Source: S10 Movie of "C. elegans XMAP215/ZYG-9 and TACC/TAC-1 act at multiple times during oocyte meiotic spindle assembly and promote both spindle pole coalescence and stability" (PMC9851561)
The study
The authors use fast-acting temperature-sensitive alleles of zyg-9 and tac-1, two regulators of microtubule stability, switching protein function off (26°C) or on (15°C) while filming oocytes inside whole immobilised worms, to test when these proteins are needed in meiosis.

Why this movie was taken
It belongs to the downshift experiments. A tac-1(or455ts) oocyte was kept at 26°C, then shifted to 15°C during the multipolar stage of meiosis I. A green sphere, added as a label, indicates the downshift; it is not a cell structure. GFP::TBB-2 marks microtubules (apparently teal) and mCherry::H2B marks chromosomes (apparently magenta); the caption does not state the colours. It is a single-panel 3D Imaris rendering from spinning disk stacks (1 µm steps, every 10 s), played at 10 frames per second. It includes a rotation of the 3D view at the early microtubule cage stage, so not every frame is a new timepoint. Scale bar 1 µm.

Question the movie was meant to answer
How are microtubules and chromosomes arranged before and after the downshift, and how are the chromosomes distributed by the end?

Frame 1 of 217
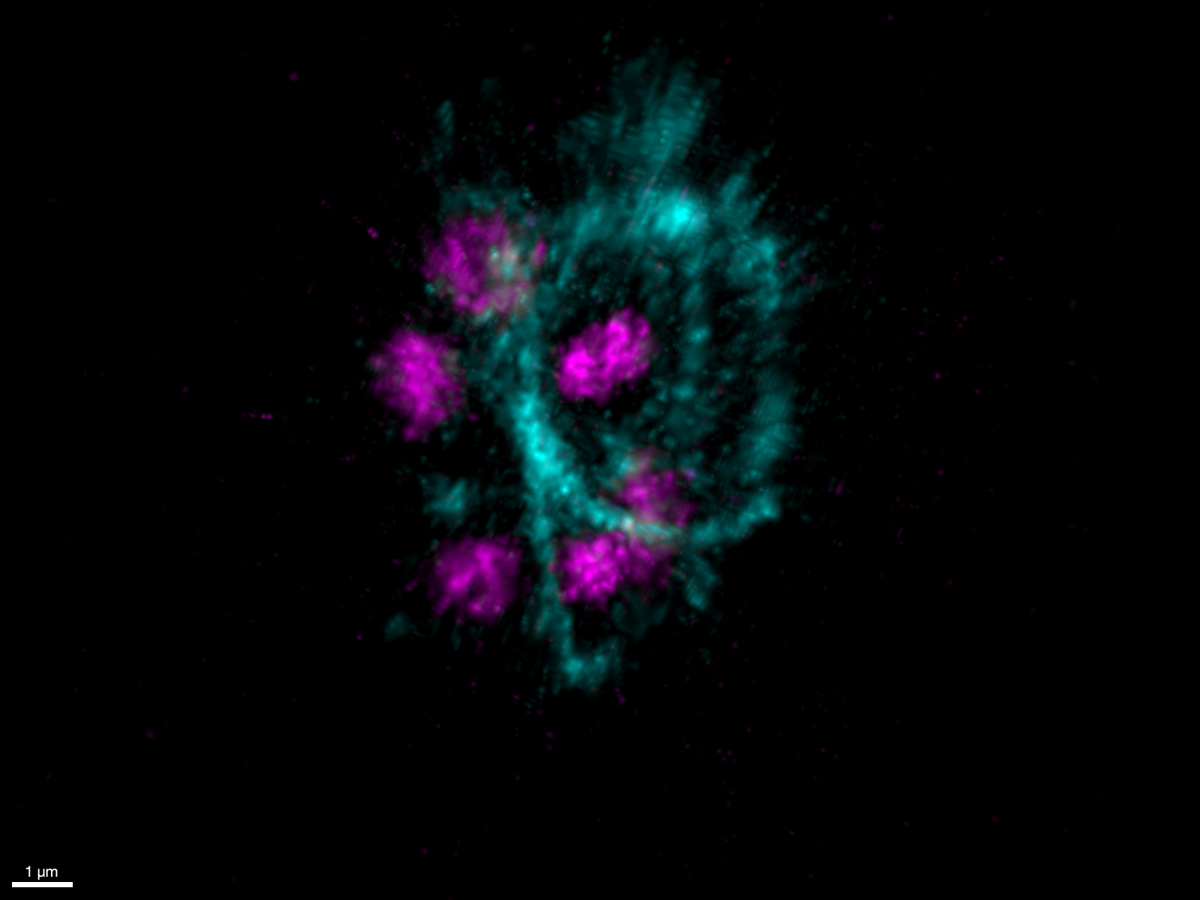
This is a *C. elegans* oocyte entering meiosis I, where a spindle must be built without centrosomes. It carries six bivalents, each a pair of homologous chromosomes joined by a crossover. In normal oocytes, nuclear envelope breakdown is followed by a cage of microtubule bundles around the chromosomes, then by many small poles that coalesce into two. The bivalents align between these poles, and one set of homologs is then discarded in a polar body. TAC-1 partners with ZYG-9, the XMAP215-family microtubule regulator. In other work, loss of either disturbs cage organisation and pole coalescence. Here the temperature-sensitive TAC-1 is held inactive at 26°C, and cooling to 15°C during the multipolar stage will test whether function restored that late can rescue the spindle and chromosome segregation.

The oocyte appears to be at the cage stage, before any bipolar axis exists. GFP::TBB-2 shows microtubules bundled into curved, branching strands enclosing a largely open space, with no focused poles. The mCherry::H2B masses, about six, fit the six bivalents; they lie apart around and within this network, and the central one looks two-lobed, as paired homologs should. Some bundles seem to run between chromosomes rather than outside them, possibly reflecting lost TAC-1 function, although projection of the 3D volume could also give that impression.

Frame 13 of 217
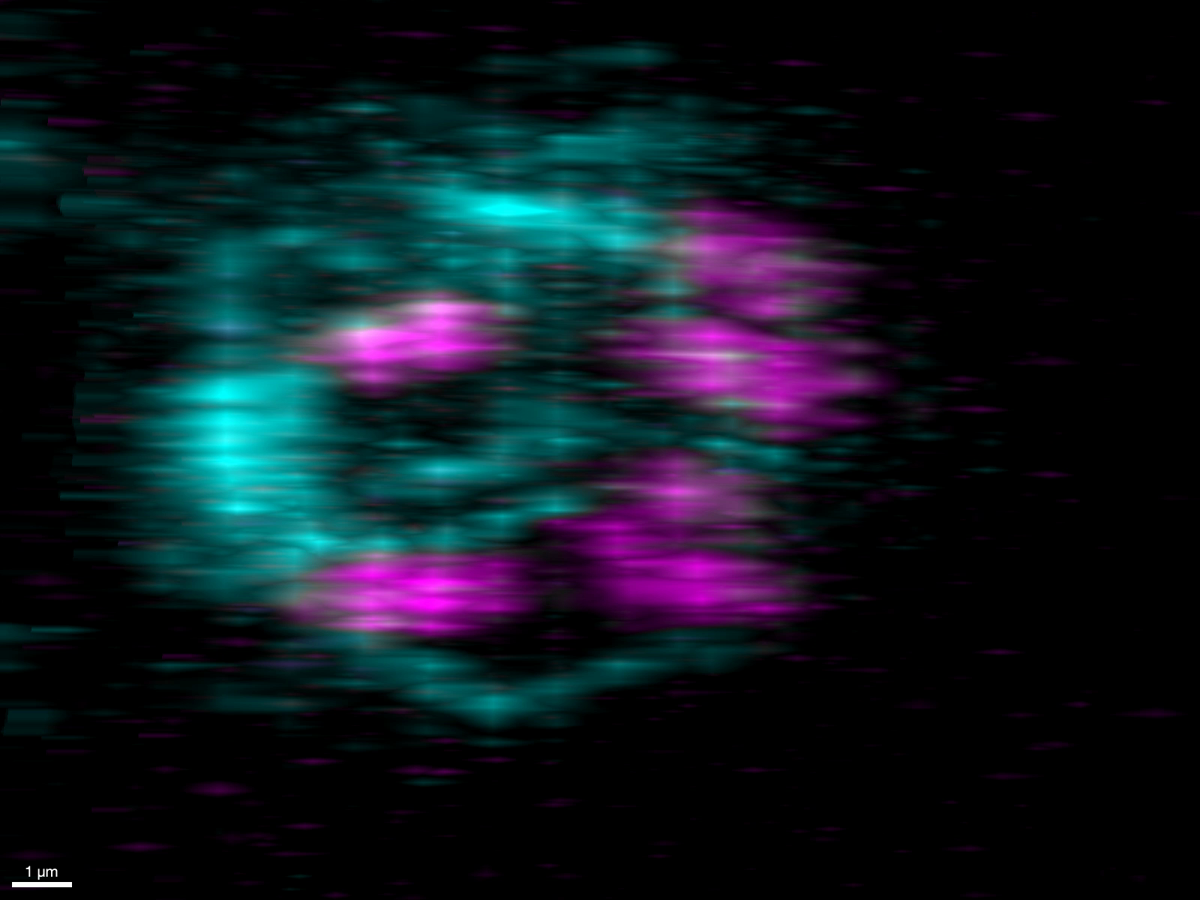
The oocyte shows no detectable change in its spindle here. The view swings around the cage at what appears to be a single timepoint, so the apparent convergence and then separation of bivalents is parallax, not chromosome movement. Their stretching reflects poor resolution in depth, not tension.

The side view adds the missing dimension. The microtubules form a hollow, three-dimensional shell with no pole or bipolar axis, and the bivalents remain scattered through its volume, two toward one face and about four toward the other. GFP::TBB-2 is dense along one face but sparse beyond the larger chromosome group, so the cage may be uneven, though signal loss with depth could contribute. Fainter strands still cross the interior between upper and lower bivalents, making simple overlap a less likely explanation for the internal bundles noted earlier. Inactive TAC-1 probably lets microtubules assemble in the space the cage normally keeps clear, but this single mutant cell cannot establish that.

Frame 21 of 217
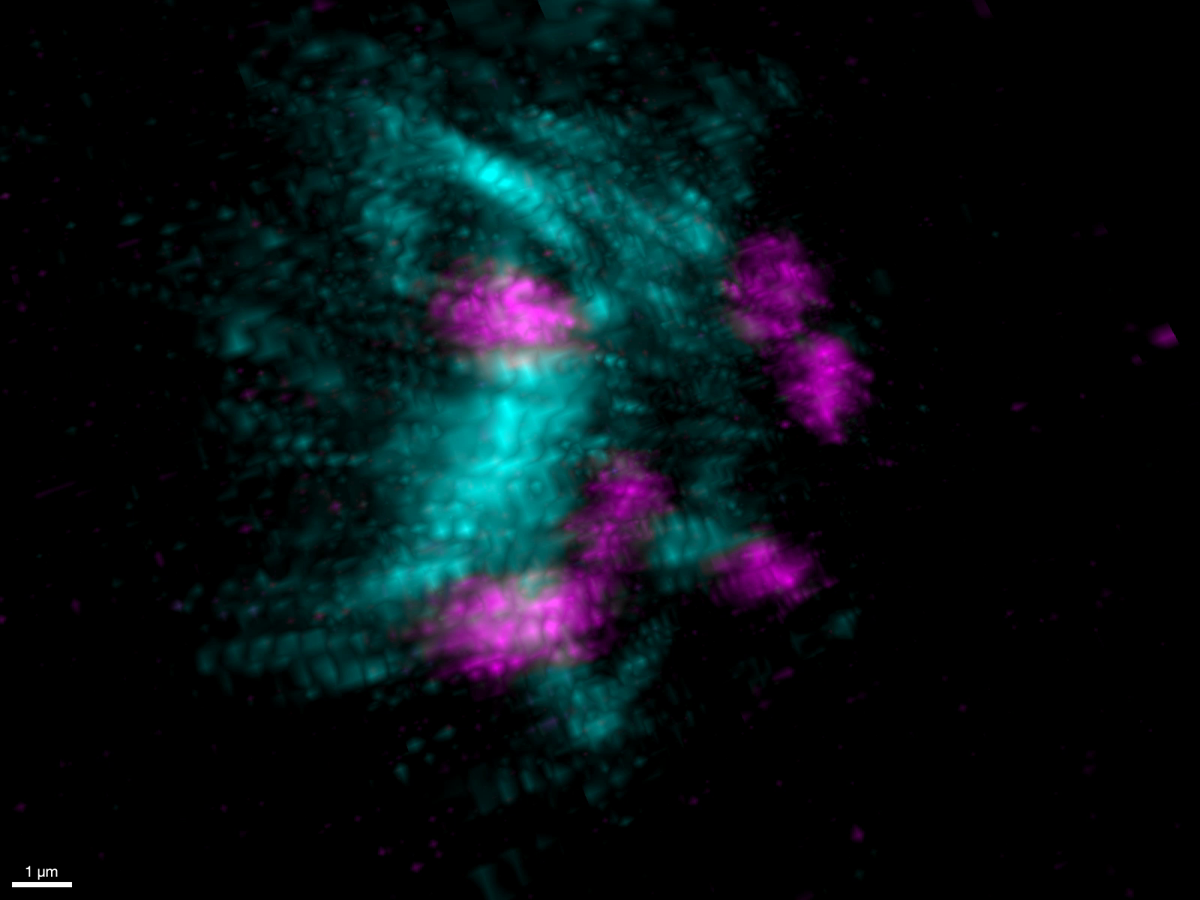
The oocyte is still at the cage stage with TAC-1 inactive. The view is only turning on around the same volume, toward its reverse side, and bivalents and bundles shift together as one rigid set, so the cage is not collapsing and no chromosome is being pulled.

The dense GFP::TBB-2 column that now seems to link two bivalents is the heavy wall seen earlier at one face of the cage, lying outside them, so it is neither a new bundle joining chromosomes nor a forming pole. The oblique angle separates six H2B masses, supporting a full set of six unaligned bivalents. One long, straight bundle above them keeps its rod shape as the view turns, so it is probably a true microtubule bundle in the shell rather than the edge of a sheet. The heavy wall now overlaps much of the interior, so this view neither strengthens nor weakens the case for internal microtubules.

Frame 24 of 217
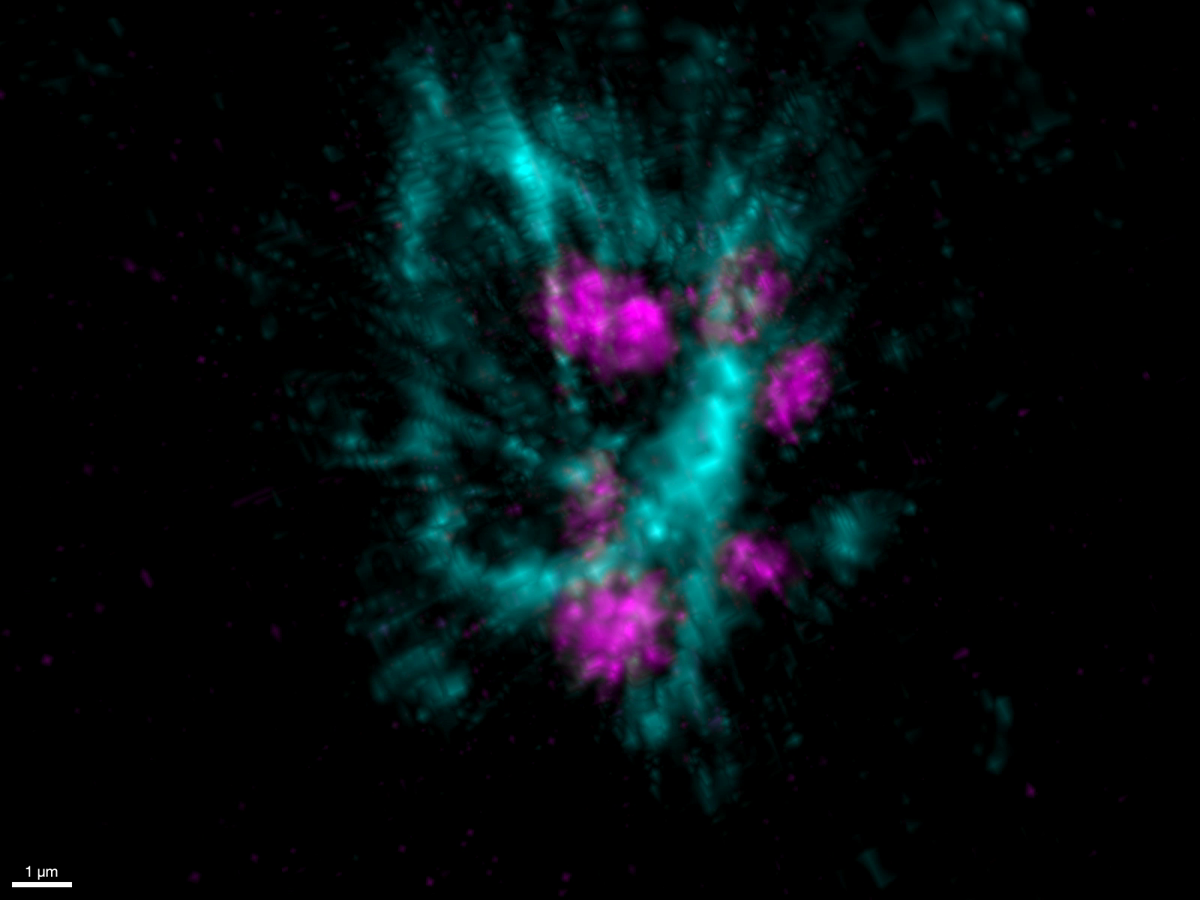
The oocyte itself has not changed: with TAC-1 still inactive and no downshift marked, the same cage is now seen almost face-on from its reverse side. H2B shows the upper bivalent as two clear lobes, fitting homologs still held together by a crossover, and the six bivalents remain scattered without a shared axis.

The heavy cage wall, now on the near side, resolves into a thick, branching bundle, with one arm curving beneath the small central bivalent and another passing the lowest one. As the view turns, this bundle shifts farther than any bivalent, placing it outside them in depth even though it appears to run between them. The brightest apparent internal bundle in the opening view therefore belongs to the cage wall, so only the fainter strands remain as possible evidence of microtubules invading the interior. The branch points are probably places where bundles meet or overlap in the cage, and nothing here shows them acting as poles.

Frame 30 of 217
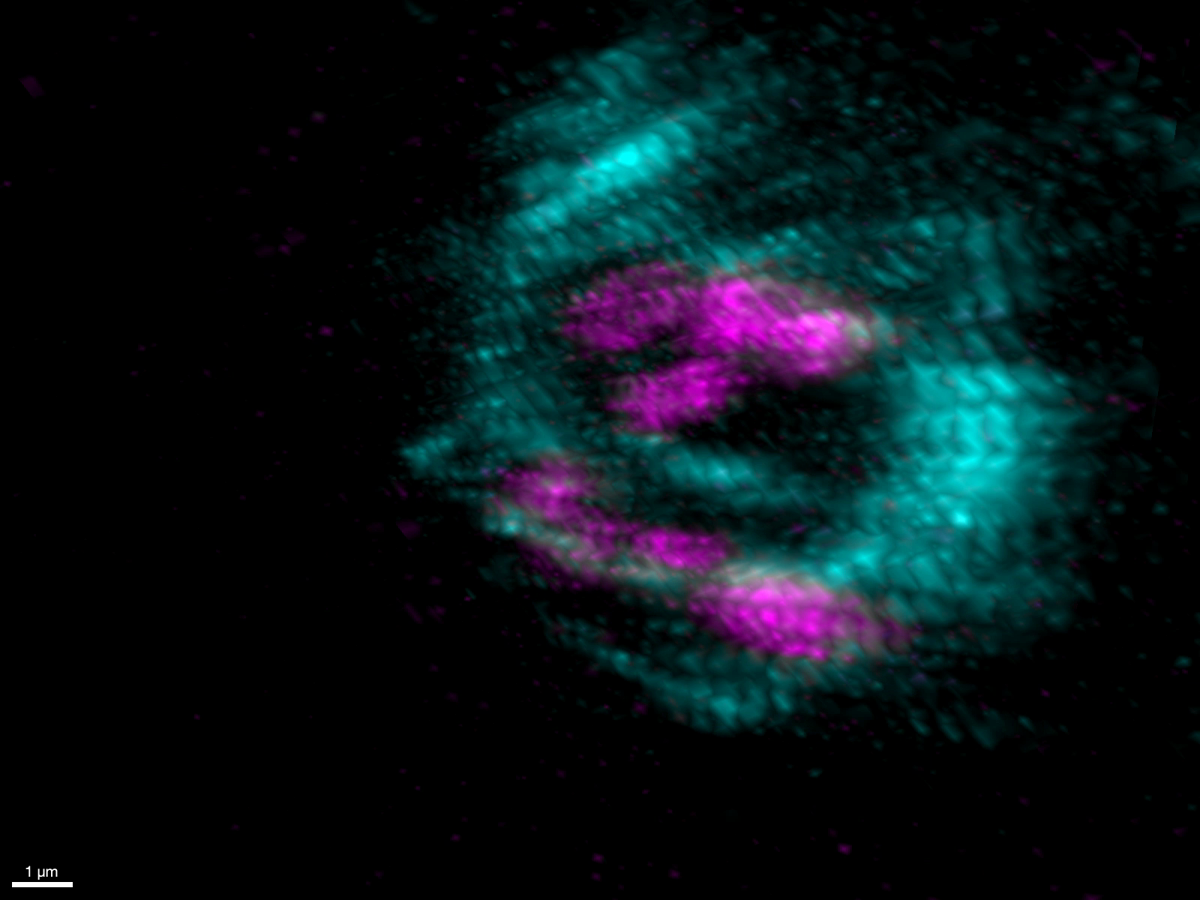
The oocyte itself has not visibly changed: the same cage, with TAC-1 still inactive, has turned past its reverse face toward a second edge-on view. The heavy microtubule wall now swings clear of most of the chromosome set, leaving a dark chamber between them, which confirms that it belongs to the shell; the lowest bivalent still reaches it. One arm continues from the wall along the lower bivalents, so part of the chromosome set lies close to the cage lining.

Three bivalents now sit above and three below, but this is not segregation. The grouping differs from the earlier side view, so it depends on the viewing angle, and their lengthening is again depth blur.

A fainter GFP::TBB-2 strand stays between the upper and lower bivalents as the wall moves away, so some microtubules probably do occupy the interior. Its length is less certain, because it stretches along the blurred depth axis as the view turns.

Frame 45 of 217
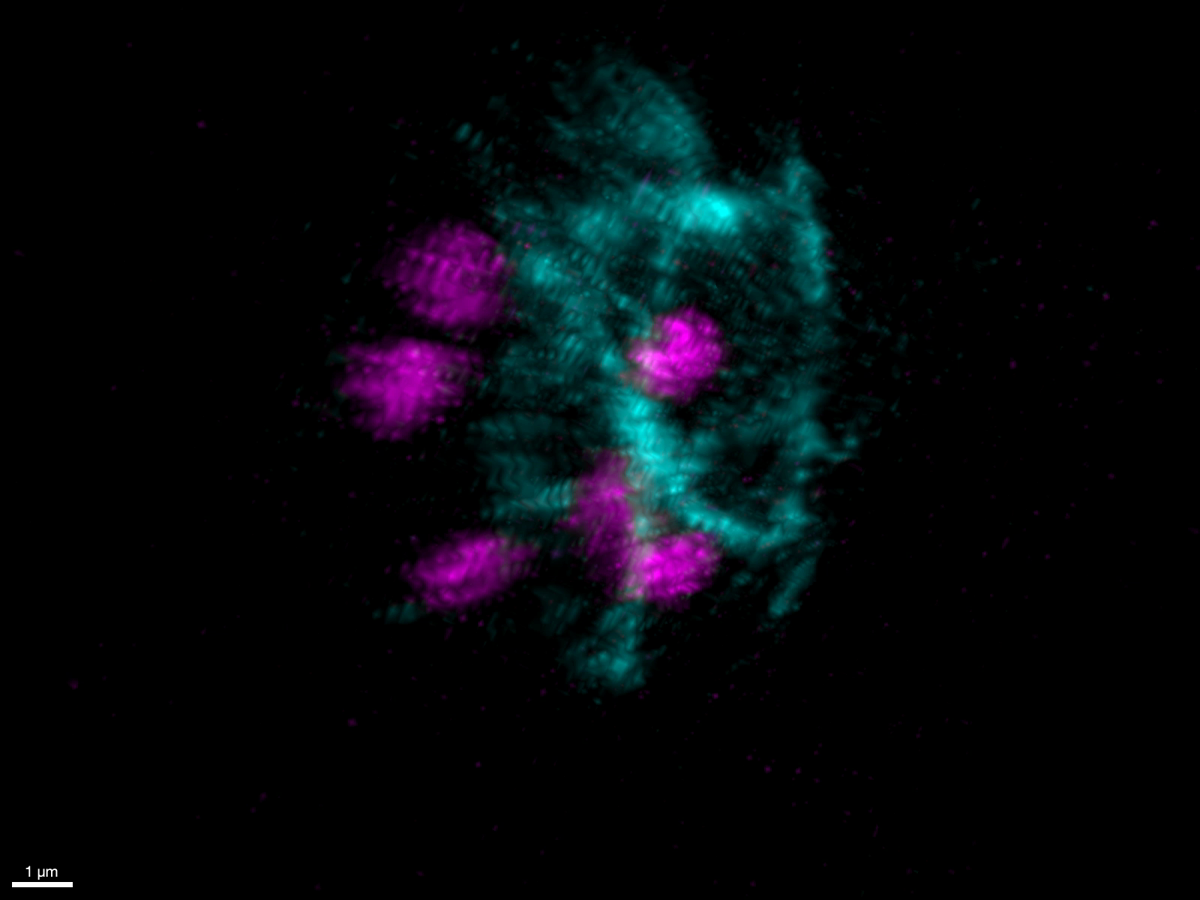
The oocyte is still at the cage stage, with TAC-1 inactive and no downshift marked. The same volume has turned through a second edge-on view, the mirror of the first, and is almost back at its starting face, so the new spacing of the bivalents is not segregation.

Edge-on, the bivalents nearest the heavy microtubule wall extend almost to it in depth, so the wall lies along one face of the shell but may contact its neighbours. Faint GFP::TBB-2 persists between the upper and lower bivalents through this turn, supporting some microtubules inside the cage, although depth blur leaves their length and orientation uncertain.

The current view resolves the wall into a branching bundle running close to the central and lower bivalents, with thinner bundles outlining an open chamber beyond it. Three other bivalents sit where microtubule signal is weak, so the cage seems unevenly built. Loss of TAC-1 could contribute, since in other work its knockdown lets bundles stray from the cage periphery (PMC7328010), but weaker signal at depth remains an alternative.

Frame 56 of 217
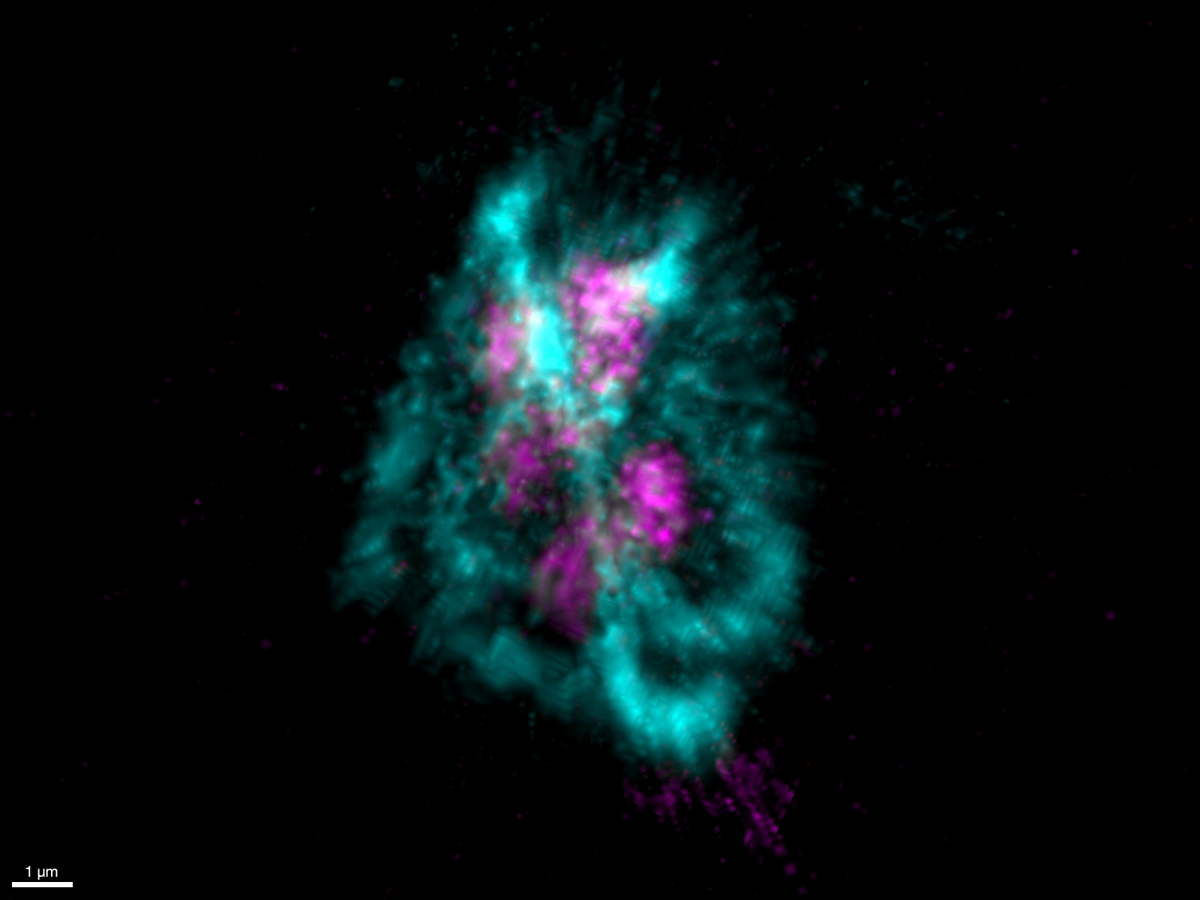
With TAC-1 still inactive and no downshift marked, the oocyte is adding microtubules to its cage while its bivalents draw closer together. The turning view ends at its starting face, and from about frame 50 real time resumes: bivalents and bundles then shift relative to one another at every timepoint. Over about a minute, total GFP::TBB-2 signal roughly doubles and the microtubule array fills out to about 10 by 7 µm, so the array grows rather than compacts, although movement into better focus could add to the brightening.

A long, bright bundle runs between two rows of three bivalents for several timepoints before breaking up into shorter bright stretches. Bundles passing between chromosomes are what other work found after ZYG-9 or TAC-1 knockdown (PMC7328010), but this one may be the former cage wall lying over them. The bivalents on the poorly covered side end up close to it, and bundles now extend around both flanks, so the weak coverage I noted earlier was not lasting.

Microtubule growth and bundling, plus motor sliding, probably drive this, although some of the shift could be whole-spindle tilting. The bright stretches may be early poles, but no two dominate and no bipolar axis exists. The faint, intermittent H2B patch outside the mass is unlikely to be a lost bivalent, since six were still separable shortly before.

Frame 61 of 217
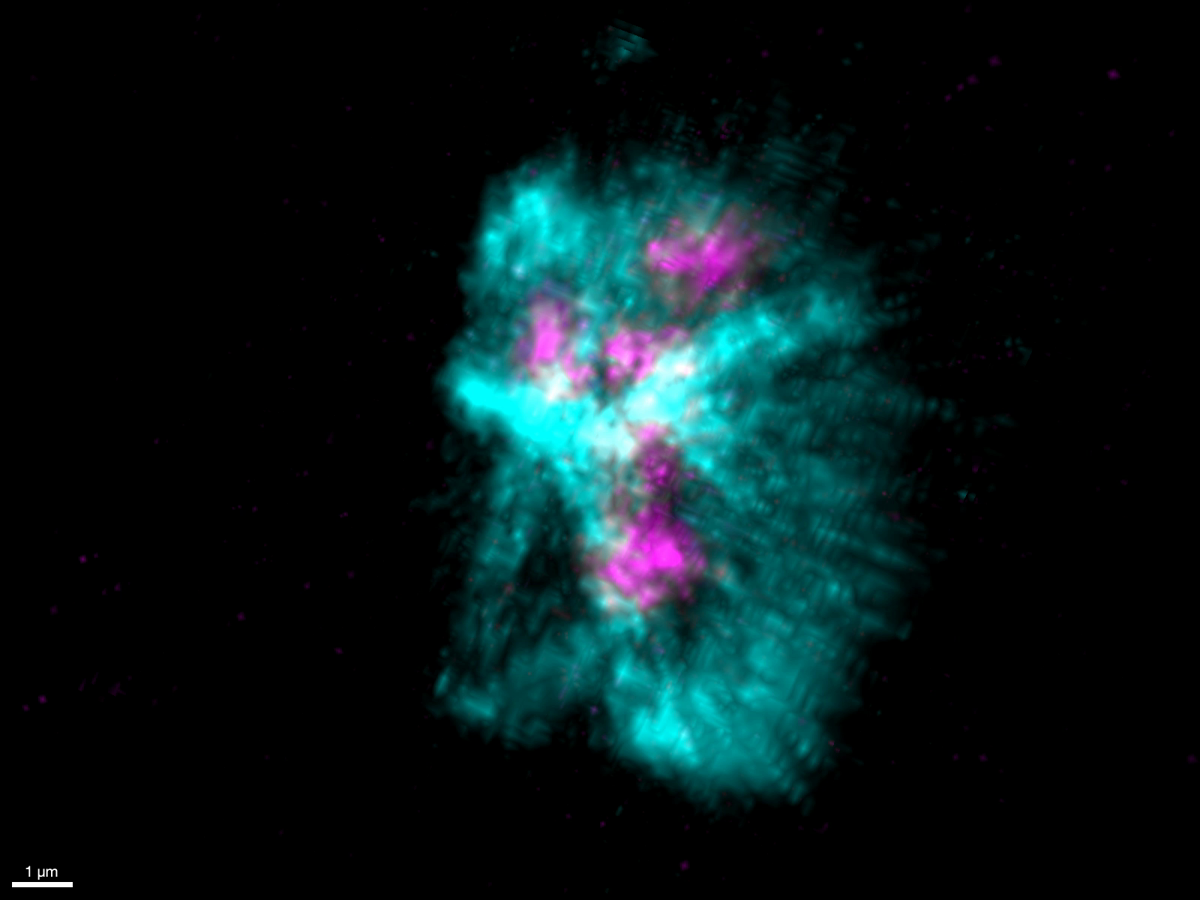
With TAC-1 still inactive and no downshift marked, the oocyte concentrates microtubules among its bivalents instead of focusing them into poles at the spindle edge. A dense GFP::TBB-2 accumulation appears in the middle of the chromosome set about two frames in and persists through changes in spindle orientation. By the end its arms branch outward between three H2B masses on one side and the rest on the other, so the chromosomes are dispersed around it, not aligned on a plate. This is not segregation, since no bipolar axis exists.

The accumulation probably combines local microtubule assembly near chromatin with motor-driven bundling, and could be a cluster of early poles; overlap in depth may exaggerate its density. In other work, ZYG-9 knockdown put tubulin and pole-marker foci between bivalents in the same way (PMC7328010). The brief stretching of the whole spindle reverses within one frame, so it probably reflects tilt or motion rather than elongation. The outer network stays large, roughly 8 by 11 µm, while total GFP::TBB-2 keeps rising.

